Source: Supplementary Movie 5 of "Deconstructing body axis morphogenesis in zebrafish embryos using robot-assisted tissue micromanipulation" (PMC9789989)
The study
The authors cut tails from zebrafish embryos at about the 15-somite stage, keep them alive as explants, damage chosen tissues by microsurgery or UV laser, and film how the tail lengthens and forms segments (somites).

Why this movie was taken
It is one of the laser ablation experiments testing how posterior tissues interact. In this explant the posterior presomitic mesoderm (PSM, the tissue that forms somites) was ablated on both left and right sides; the tailbud was not targeted. H2B-mCherry (magenta) marks cell nuclei. Single panel, light-sheet fluorescence, imaged at 28 °C. The printed clock, read as hours:minutes, runs from 00:00 to 07:55; 00:00 is the start of filming, some time after ablation. About 97 distinct frames suggest roughly 5 min per frame (the methods state 3 min). Scale bar 100 µm. No structures or axes are labelled in the frames; whether they are projections or single planes is not stated.

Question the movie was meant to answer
After both sides of the posterior PSM are ablated, what happens over time to the length and shape of the tail and notochord, and to the ablated region?

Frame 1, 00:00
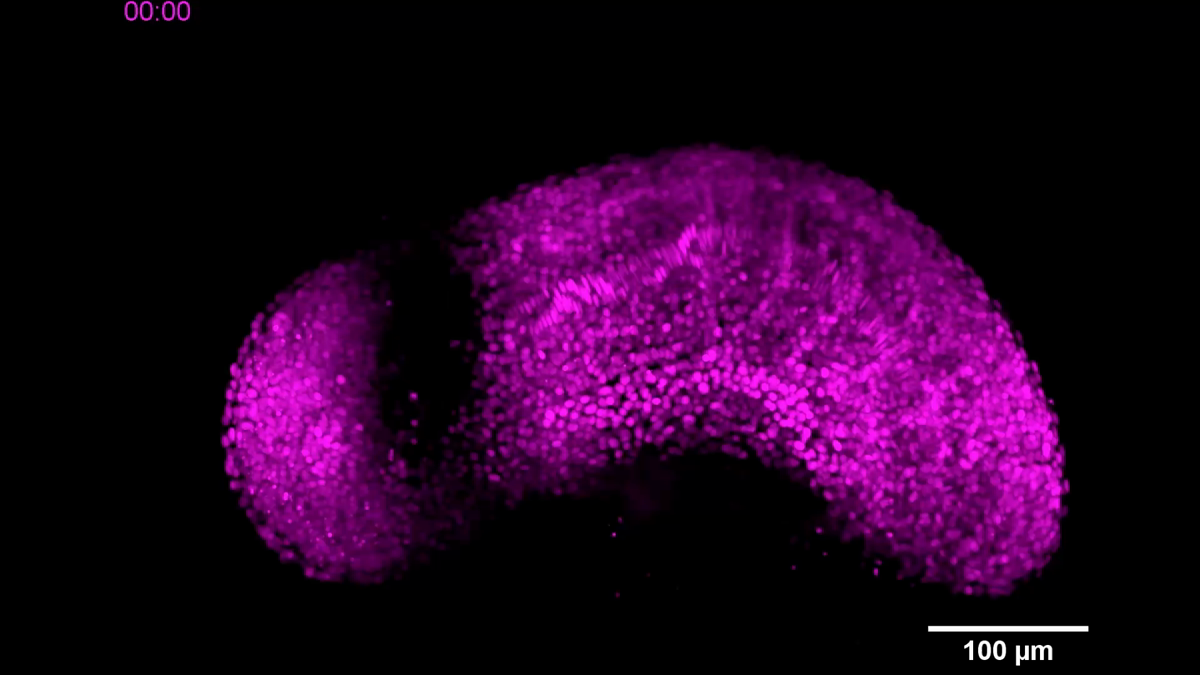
This zebrafish tail explant normally lengthens by coordinating several tissues. Tailbud progenitors supply the presomitic mesoderm (PSM) on both sides, and the PSM matures and segments into somites from its anterior end. Between the two sides, the notochord extends as its cells intercalate into a stack and later swell with vacuoles. Ablating the posterior PSM bilaterally asks whether the tailbud and axial tissues can keep elongating, and stay straight, without the mesoderm that links and flanks them.

At the start, the explant is a curved body about 0.5 mm long, its concave side probably ventral, where the yolk was. A band roughly 60 µm wide is almost empty of H2B-mCherry nuclei and separates a rounded cap, most likely the tailbud, from the trunk-side tissue. Sparse nuclei still connect the two ventrally, and a few bright specks in the gap may be debris from dying cells. Bleaching could account for some of the darkness, so the loss of signal alone does not prove that every cell was killed. Closely packed, elongated nuclei along the mid-axis are probably stacked notochord cells; I cannot follow them across the gap. The tailbud cap remains densely nucleated, so its progenitors appear to have been spared, though their ability to feed the axis is untested.

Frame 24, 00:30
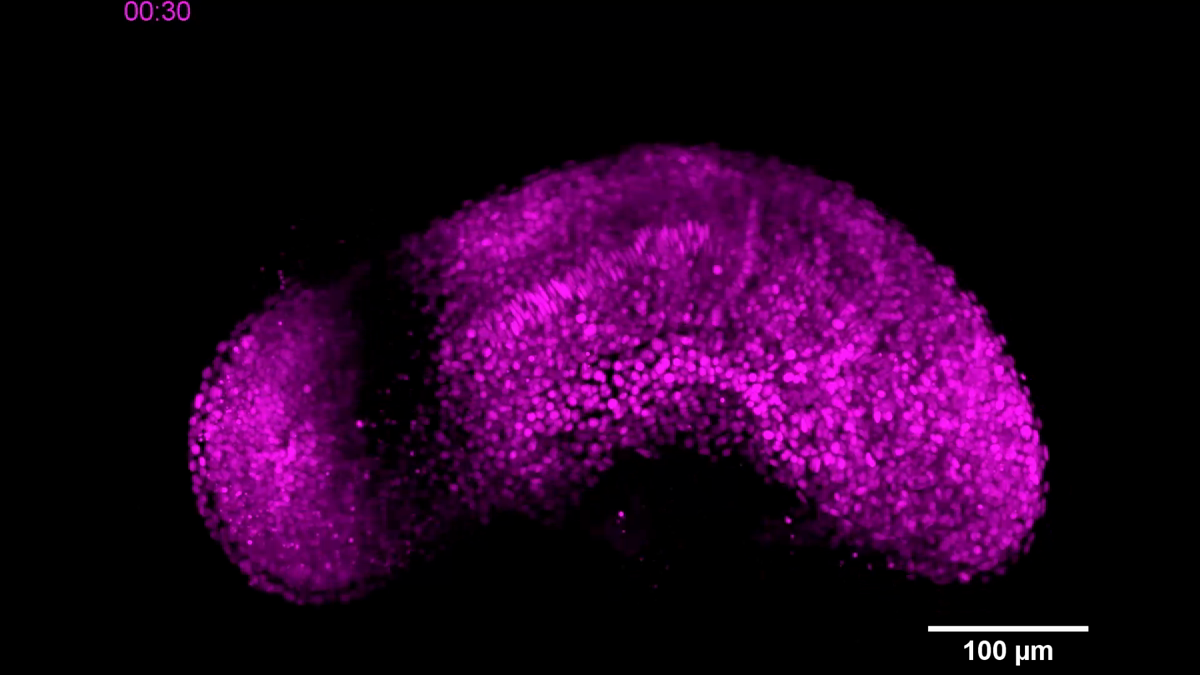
The explant begins to close the ablated zone, mainly by drawing its edges together. The nucleus-poor band narrows from about 60 to 50 µm, mostly gradually, as landmarks on the trunk edge move some 5-10 µm closer to those on the tailbud. Few cells have entered: the ventral half gains only a handful of nuclei and the dorsal part stays nearly empty. In zebrafish the fluid-like region is the tailbud's mesodermal progenitor zone, while the PSM is more solid-like [PMC11845790], so a trunk edge that advances as a sheet is plausible. Contraction of the surrounding skin, or shrinkage of damaged tissue in the gap, could pull it in; a nuclear marker reports neither. Recovery of bleached nuclei is less likely this early, as new H2B-mCherry needs time to mature.

From about 00:15, small specks appear just outside the dorsal surface beside the gap, probably debris shed from damaged cells. The tailbud sinks about 10 µm ventrally while the mid-trunk rises by a similar amount, so the explant is also rotating or bending. The stacked notochord nuclei form a more continuous row, perhaps through ongoing intercalation, though a shift in viewing depth could do the same. The explant has lengthened by less than 10 µm end to end.

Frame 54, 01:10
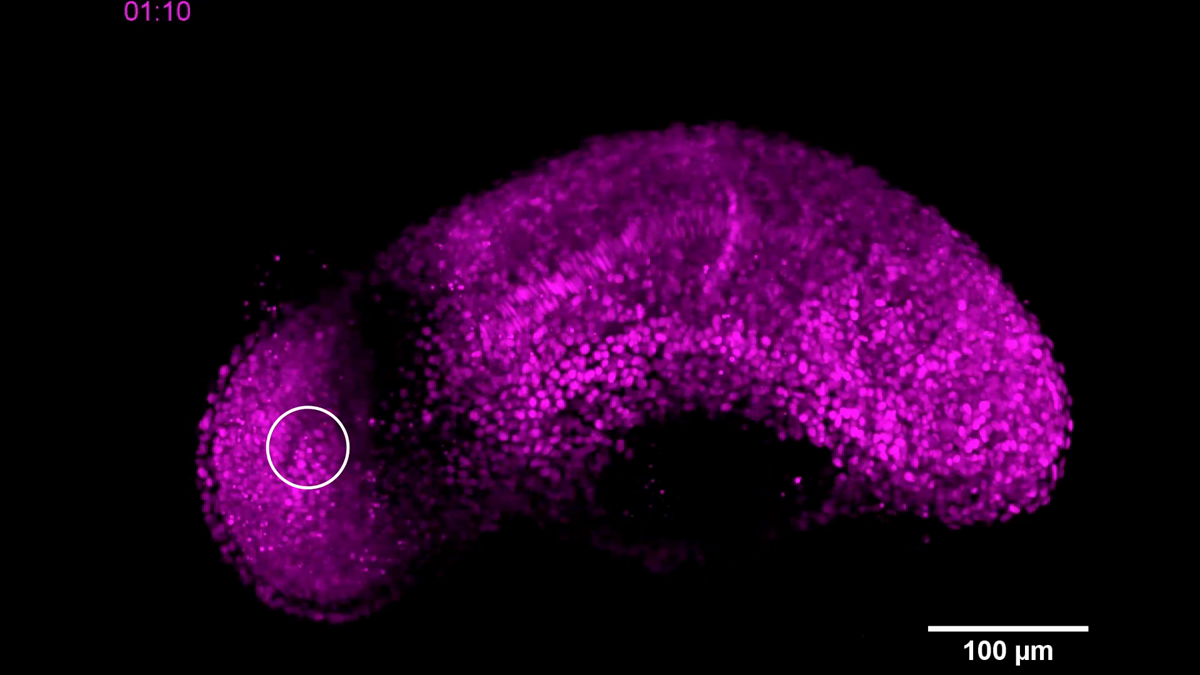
The explant keeps closing its wound, now both by bringing its edges together and by letting cells in. Tissue landmarks on the two sides come roughly another 10 µm closer, and loosely spaced nuclei spread from the trunk-side edge and ventral bridge, so nuclei in the gap nearly double while the clear band shrinks to about 40 µm. Its dorsal part still holds few nuclei. The cells are probably surviving mesoderm or skin edging in; most appear nearer the trunk than the tailbud, which argues against rapid refilling by tailbud progenitors. Specks outside the dorsal notch have multiplied, so the wound is probably still shedding dead cells.

Elongation remains slight, at roughly 10 µm end to end. The trunk end has lifted and the ventral concavity has widened, which could be uncurling or rotation of the explant. The posterior end of the notochord stack has not visibly crossed the gap, and its anterior nuclei are fainter, probably from a change in viewing depth.

The authors' circle, present from 00:35, marks a cluster of small tailbud nuclei. It may be the notochord's posterior tip or its progenitors, but this is a guess.

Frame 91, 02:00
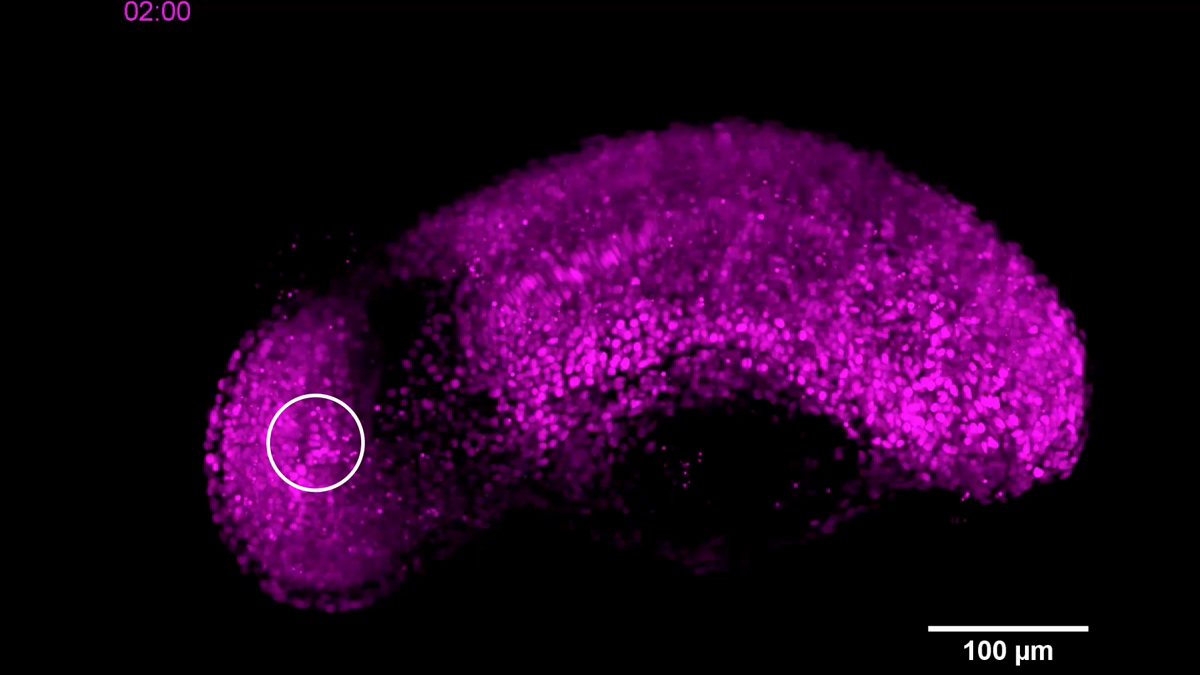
The explant's repair is now lopsided, and its edges have stopped drawing together. Tailbud and trunk margins drift in step, while loose cells keep populating the ventral half of the ablated zone. The dorsal part remains an almost nucleus-free pocket, still about 35-40 µm across and now more clearly bounded by tissue. Infilling by mobile cells, either mesoderm or overlying skin, fits this better than further pulling. The densely nucleated trunk margin looks rounded, perhaps because its cohesive cells minimise free surface, leaving mainly looser cells to cross.

The tailbud is not just a passive cap: the cluster of nuclei inside the authors' circle becomes more distinct, with short rows of nuclei. Local progenitor rearrangement could produce this, possibly with notochord formation, but a change in viewing depth remains possible. The trunk notochord stack still stops short of the gap. End-to-end gain is under about 10 µm, and the trunk end keeps lifting, so uncurling or rotation could account for much of it.

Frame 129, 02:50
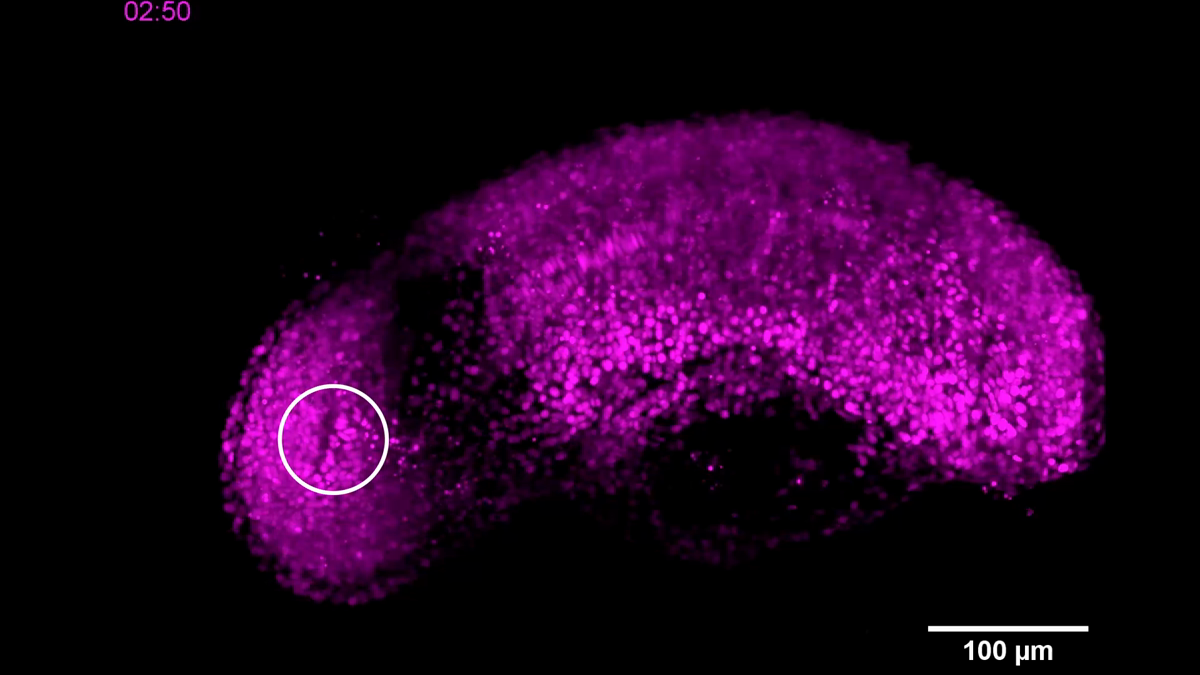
The explant's wound changes shape more than it closes. Across it, the dorsal edges of tailbud and trunk come about 5 µm closer, while the ventral edges move slightly apart, leaving the dense margins roughly 55 µm apart dorsally but 80 µm or more farther ventrally. Loose cells reach a little farther dorsally and the nucleus-poor pocket shrinks to about 30 µm. By 02:50 a thin, dim layer of nuclei bridges the dorsal notch, so skin is probably sealing over the wound. The trunk margin sharpens into a straight edge; cohesive mesoderm or a forming segment boundary could explain this, but I see no clear somite.

In the tailbud, the circled cells gradually separate from their neighbours: a dark cleft appears by about 02:05 and persists, while the cluster becomes coarser. This strengthens the case for local tissue organisation, perhaps notochord progenitors condensing without visible contact with the trunk notochord, although a changing plane could contribute.

Both ends shift together by about 10 µm, so the explant gains no measurable length. Its trunk end reaches the border of the imaged field by about 02:25, so length is a minimum from here.

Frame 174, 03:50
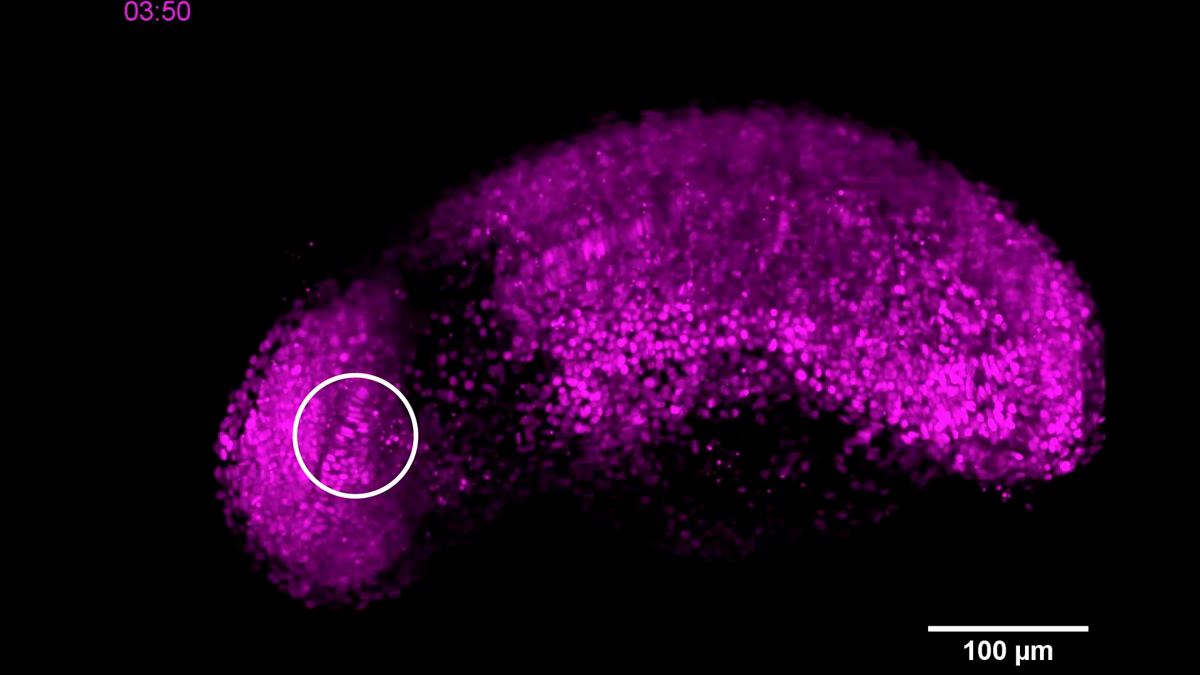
The tailbud is building a notochord-like rod of its own, with no visible connection to the trunk notochord. The circled cells resolve gradually into a ladder of flattened nuclei, about 60 µm long, single-file dorsally but still a broader cluster at its ventral end, and flanked by dark clefts. Such stacking is the usual sign of notochord cells intercalating, and the dark borders probably mark a sheath or tissue boundary. This makes notochord progenitors a stronger reading than before. Notochord lying bleached or deeper in the gap could still link the two parts. The rod is steeply angled to the trunk notochord, but the tailbud itself curls ventrally, so the rod may simply follow it. It is not without mesodermal neighbours: a companion Her1-YFP recording, whose drift matches this one and so is probably the same explant, shows Her1-positive cells beside it by now.

Repair has stalled. The number of loose cells in the gap is unchanged, and at mid-height the dense margins separate to about 105 µm as the ventral trunk margin retreats by roughly 10-15 µm, perhaps as its cells compact or disperse. The dorsal notch persists above a thin bridge of skin. End-to-end length has not clearly changed, although the field edge cuts off the trunk end: the new rod is not yet producing clear elongation.

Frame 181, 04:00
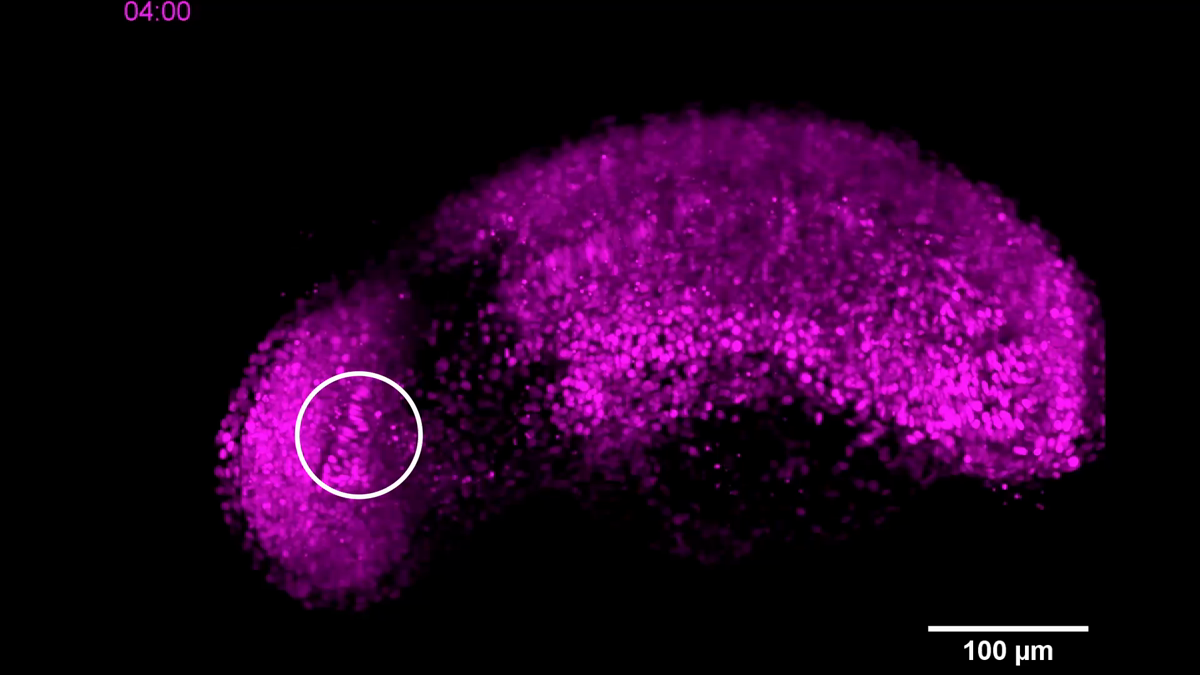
The explant holds its shape over these ten minutes, so tissue organisation in the tailbud still has no visible counterpart in axis elongation. End-to-end length is unchanged within a few micrometres, although the trunk end already meets the edge of the imaged field. The dorsal pocket of the wound stays almost empty of nuclei, and loosely spaced cells still occupy its ventral half without drawing the dense tailbud and trunk margins together.

The rod of flattened nuclei in the tailbud persists with its dark borders and its steep angle to the trunk notochord. Its persistence supports a real stack of probable notochord cells rather than a chance alignment, but the stack has not clearly lengthened.

The trunk notochord stack dims a little while nuclei across the trunk change their pattern together, more likely a small shift in position or viewing depth than cell loss.

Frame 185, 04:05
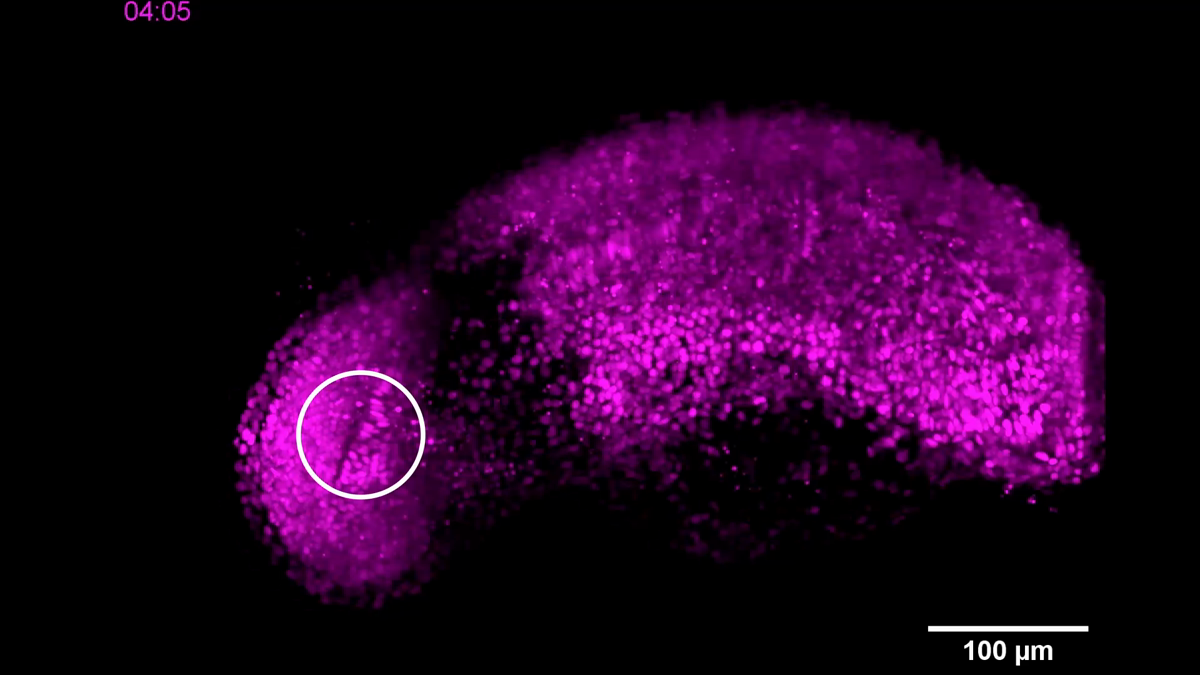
The explant moves as one piece rather than changing shape. The tailbud, the wound pocket and the trunk all shift about 12-14 µm toward the trunk end in a single step, while the gap between the dense margins stays about as wide as before. Tissue contraction would have drawn the margins together, so this is probably a slip of the mounted explant or a stage adjustment.

The shift pushes more of the trunk end beyond the edge of the imaged field, which already cut it off, so the apparent shortening of about 10 µm is not real.

The probable notochord rod travels with the tailbud, keeping its stacked nuclei and its steep angle to the trunk notochord, which supports its being embedded tissue. The dark cleft along its posterior side looks longer and sharper, but five minutes and a sudden shift make a change of viewing depth likelier than new boundary formation.

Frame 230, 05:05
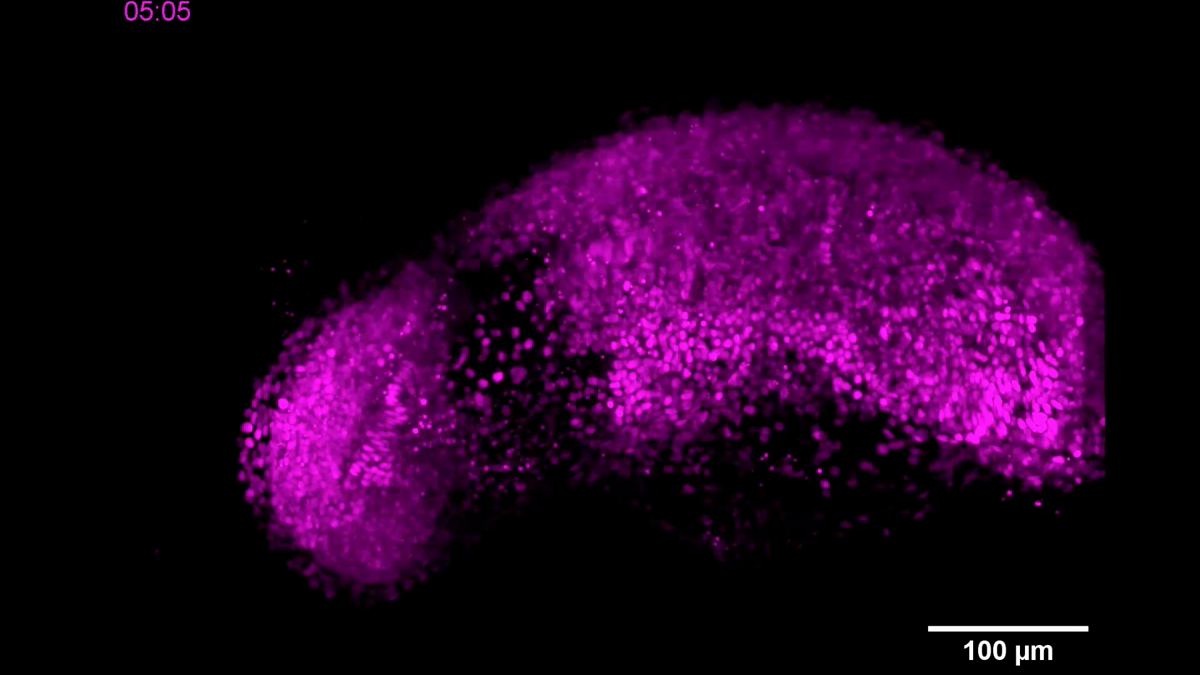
The tailbud's probable notochord rod is now lengthening, still without a visible link to the trunk notochord. Its ladder of flattened nuclei grows from roughly 70 to 80 µm, mainly at its dorsal end, where it stays single-file; its ventral end remains a wider cluster. Such lengthening fits continued intercalation, perhaps with progenitors joining the stack, though a changing plane may have revealed part of it. The tailbud's long axis also tilts by about 10°, its dorsal part leaning toward the trunk.

More nuclei appear in the gap and the dorsal pocket shrinks under the skin. Most of the gain is already there by 04:15, just as the explant slips another 5 µm or so, which is faster than crawling would easily explain, so a depth shift probably contributes. The dense margins do not close at mid-height.

The explant still does not clearly elongate. The dense tailbud core moves toward the trunk, mostly with that slip, while its skin at the tip stays nearly in place, widening the space between them from about 10 to 16 µm. Skin is therefore probably starting to lift off the core, as a fin fold does. More specks dot the tailbud's trunk-facing side, possibly fragments of dying cells.

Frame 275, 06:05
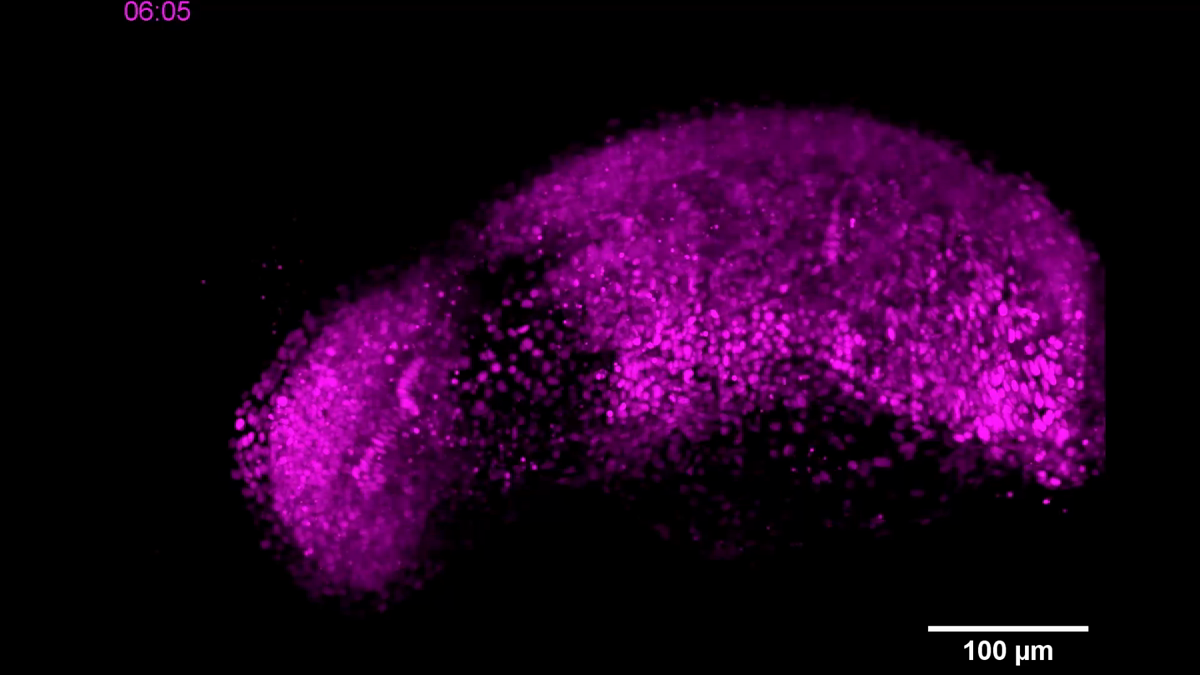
The rod in the tailbud, probably notochord, now seems to be bending as it organises. From about 05:35 its dorsal end resolves into a tight, bright arc of flattened nuclei roughly 35-40 µm long, while the ventral ladder stays angled, leaving the whole path sinuous and about 90 µm long. At the ventral end the wider cluster of nuclei begins to narrow toward single file, which is what intercalation would produce. A rod that lengthens this way with no open path ahead could buckle; in the same study's embedded explant without ablation, the notochord also buckles. But the posterior cleft fades, so a change in viewing depth may have revealed a neighbouring structure, such as floor plate, instead.

Skin continues to bridge the dorsal notch between tailbud and trunk. Beneath it, a small nucleus-poor pocket remains, loose cells still occupy the gap and the dense margins do not approach, so surface healing is outpacing restoration of the mesoderm.

The outer edge of the tail tip advances by only about 4 µm and the dense tailbud core not at all, so the skin at the tip is lifting farther off the core, to about 21 µm. A transverse row of trunk nuclei, perhaps a somite boundary, stays nearly still. Local rod formation is therefore yielding no clear axis elongation.

